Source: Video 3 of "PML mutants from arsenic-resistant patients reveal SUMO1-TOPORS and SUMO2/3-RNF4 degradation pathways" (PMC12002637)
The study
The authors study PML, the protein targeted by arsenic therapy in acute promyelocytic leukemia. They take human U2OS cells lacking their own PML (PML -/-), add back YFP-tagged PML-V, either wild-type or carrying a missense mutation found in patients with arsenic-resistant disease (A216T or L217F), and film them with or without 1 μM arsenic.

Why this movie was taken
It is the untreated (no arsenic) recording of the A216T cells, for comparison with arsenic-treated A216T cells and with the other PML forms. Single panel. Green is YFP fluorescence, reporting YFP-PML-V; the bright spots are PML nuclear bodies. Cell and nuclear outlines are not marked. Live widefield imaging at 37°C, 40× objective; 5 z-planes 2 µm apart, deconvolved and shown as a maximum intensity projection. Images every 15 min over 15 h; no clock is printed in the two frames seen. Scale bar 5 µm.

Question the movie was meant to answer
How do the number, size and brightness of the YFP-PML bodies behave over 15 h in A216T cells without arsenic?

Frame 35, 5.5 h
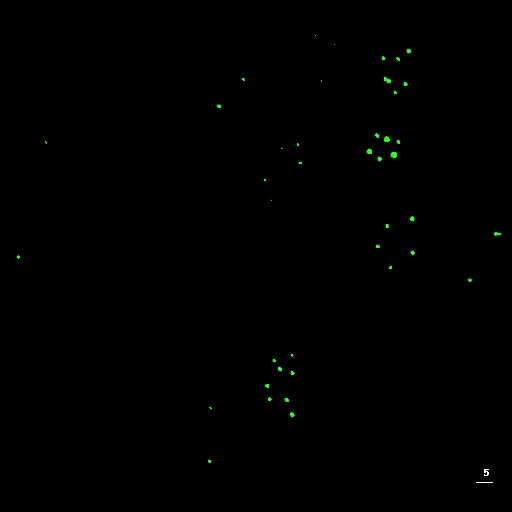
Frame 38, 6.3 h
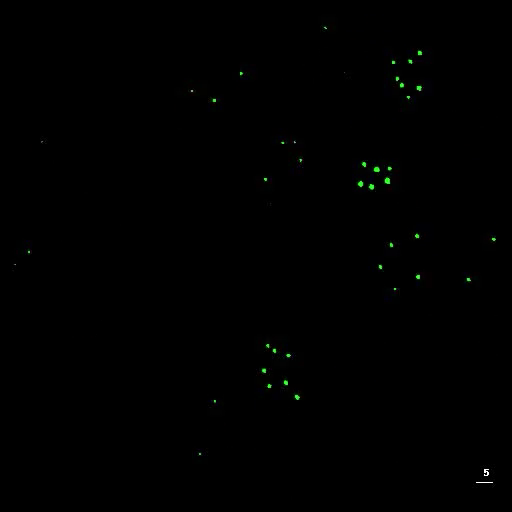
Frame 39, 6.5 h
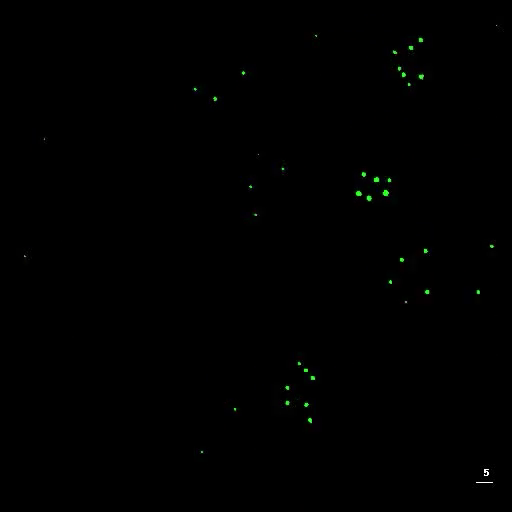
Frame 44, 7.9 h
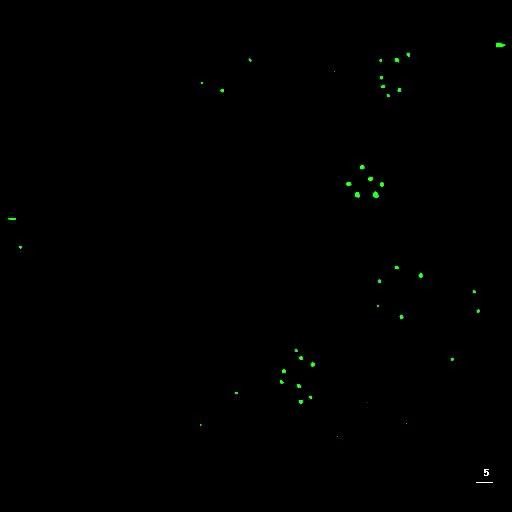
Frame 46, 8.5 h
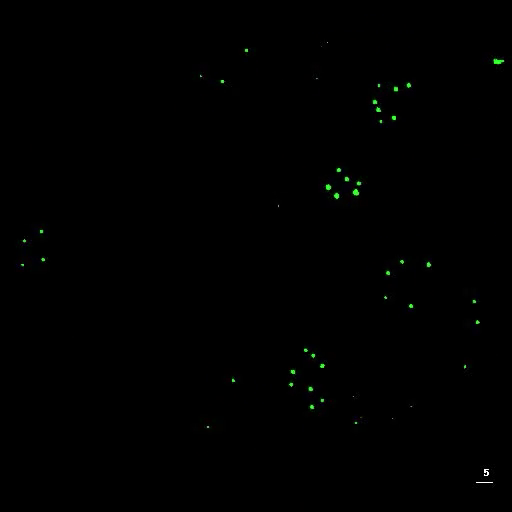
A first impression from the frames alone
The same two A216T bodies appear to touch twice, hours apart, and separate both times. Seen: the notes record contacts at 5.5 h and 12.0 h separately. Following the seven-body pattern through its clockwise turn at about 9.5 h, both contacts seem to involve the same neighbours: the left-side pair at 5.5-9.3 h becomes the upper-left pair at 9.8-12.0 h. Spacing is about 2-3 µm between contacts. At 12.0 h the pair closes while the gap to the next body grows slightly, so uniform foreshortening of the nucleus does not explain it well. Inference: the two bodies may lie on a shared or flexible chromatin region, or be loosely tethered, so that they repeatedly approach without coalescing. That would fit gel-like or shelled bodies better than liquid droplets. Projection overlap remains possible because the z-step is 2 µm.

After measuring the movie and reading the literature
Same two PML bodies nearly meet twice
In one moving nucleus the same two neighbouring PML bodies came close together in two single frames about 4.75 hours apart and moved back each time, which flat tilting or stretching does not explain; but physical contact is not shown, and one pair meeting twice is no evidence of a special link between them.

What is not shown comes first. Contact needs z-planes and unclipped intensity; a tether needs chromatin labelling and faster imaging; material state needs FRAP. None can be tested in this projection.

What is seen is narrower. In one A216T nucleus, seven bodies can be followed from frame 33 to 69 through a clockwise turn. The same two neighbours, normally 2.5 um apart, have centres 1.16 um apart at frame 35 and 1.50 um at frame 59, one time point each, and are back by the next. Predictions from the five other bodies are 2.3-2.5 um, and a rigid three-dimensional model misses by about 4 SD. The lateral approach is therefore real. The stated clock is wrong because of duplicated frames and an offset start; the events are about 4.75 h apart.

Several measurements count against reading more into it. Of 567 pair-frames in this nucleus, 16 show unexplained closing of more than 0.6 um, and only 2 are this pair. One partner deviates nearly as much in three other frames without an approach. This is the closest pair in the nucleus, and two dips landing on one pair has a chance of 0.158 among the 10 tracked close pairs. Mostly one body moved the first time and mostly the other the second. I had suspected nuclear turning as a trigger; rotation at the events is not unusual (p = 0.17), so I drop that.

It is not peculiar to untreated A216T. In a WT movie two automatically tracked pairs closed to 1.47 and 1.55 um where affine maps predict 2.4-2.7 and 2.1-2.35 um. In an untreated L217F nucleus one pair closed to 1.01, 0.80 and 1.55 um at frames 19, 26 and 30, though it reopened only to 1.48 um after the first. In arsenic-treated A216T one pair approached, reopened, then became one blob that stayed single to frame 50, an apparent merger that argues against a general inability to coalesce.

The simplest account is locally held bodies with occasional jumps, nearest neighbours meeting most often. That agrees with corralled PML bodies, positional stability through chromatin and telomere condensates that relax back. Chromatin's role here is inferred. The source paper reports only number, size and intensity; Fig. 1 is the sole figure of this experiment, and Figs 3 and 5 are fixed cells. What remains new is a single example, of modest interest.

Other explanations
1. Pair-specific tether or shared chromatin (about 10%). For: same pair twice. Against: chance of this is 0.158, narrow spacing between events, different body moving each time, n = 1 pair. The needed test (chromatin label, faster imaging) cannot be run.
2. Real contact without fusion, gel-like or shelled bodies (about 10%). For: joined display blob, possible slight overlap at frame 35. Against: peaks separable, z unknown. In arsenic-treated A216T one pair went 2.52, 3.17, 1.56, 2.60 um, then a single blob (0.58 um) that remained one body to frame 50: an apparent merger, n = 1, not separable from overlap or loss from view. FRAP is needed.
3. Tilt, roll or projection alone (under 5%). Against: affine, rigid and rank-3 models. The rank-3 fit has 8 free values from 10 coordinates per frame, so out-of-plane deformation is weakly constrained.
4. Tracking swap or video artefact (under 3%). Against: frames 35 and 59 are unique and not blended.

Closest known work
Nearest: PMC8988007 (passages read): telomere condensates with nearest neighbours 2.4 um apart move subdiffusively, rarely meet, and relax back if released before contact. Same: approach and relaxation at the same scale. Differs: telomeres, optogenetic pulling; they fuse on contact.
PMC535927 (passages read): reviews PML-body diffusion in a moving chromatin corral, large ATP-dependent movements, fission and fusion after stress. Same: local confinement with occasional movement. Differs: no pair approach, no mutants.
PMC5980967 (passages read): PML bodies positionally stable through chromatin; force-induced PML microstructures fuse.
PMC8613291 (passages read): simulation, chromatin hinders nucleolus coalescence.
PMC9122205 (passages read): PML bodies may be gel-like; arsenic agglomeration reversible.
PMC11574006: search result only.
Left as new: only the single A216T example of one pair approaching twice; no new mechanism. Muratani 2002 and Eskiw 2003 seen only as citations, not opened.

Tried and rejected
- Affine or rigid tilt as the cause: rejected.
- Different pairs at the two events: rejected.
- Duplicate or spliced frames as the cause: rejected, though the clock is wrong.
- Nuclear rotation as trigger: tested, not significant, p = 0.17; withdrawn.
- Same-pair repeat as evidence of a tether: 0.158 by chance; not supported.
- Specificity to untreated A216T: rejected.
- L217F frame 26 as a clean second approach: only partly. Taking frame 25 as reference the pair was already near (affine 1.16, observed 0.80 um); taking frame 28 it is 2.06 against 0.80. Frames 19 to 20 reopened only to 1.48 um.
- Automatic hits on the scale-bar text (2.36 um 'pairs', and three of four dips in the arsenic A216T movie) were excluded.

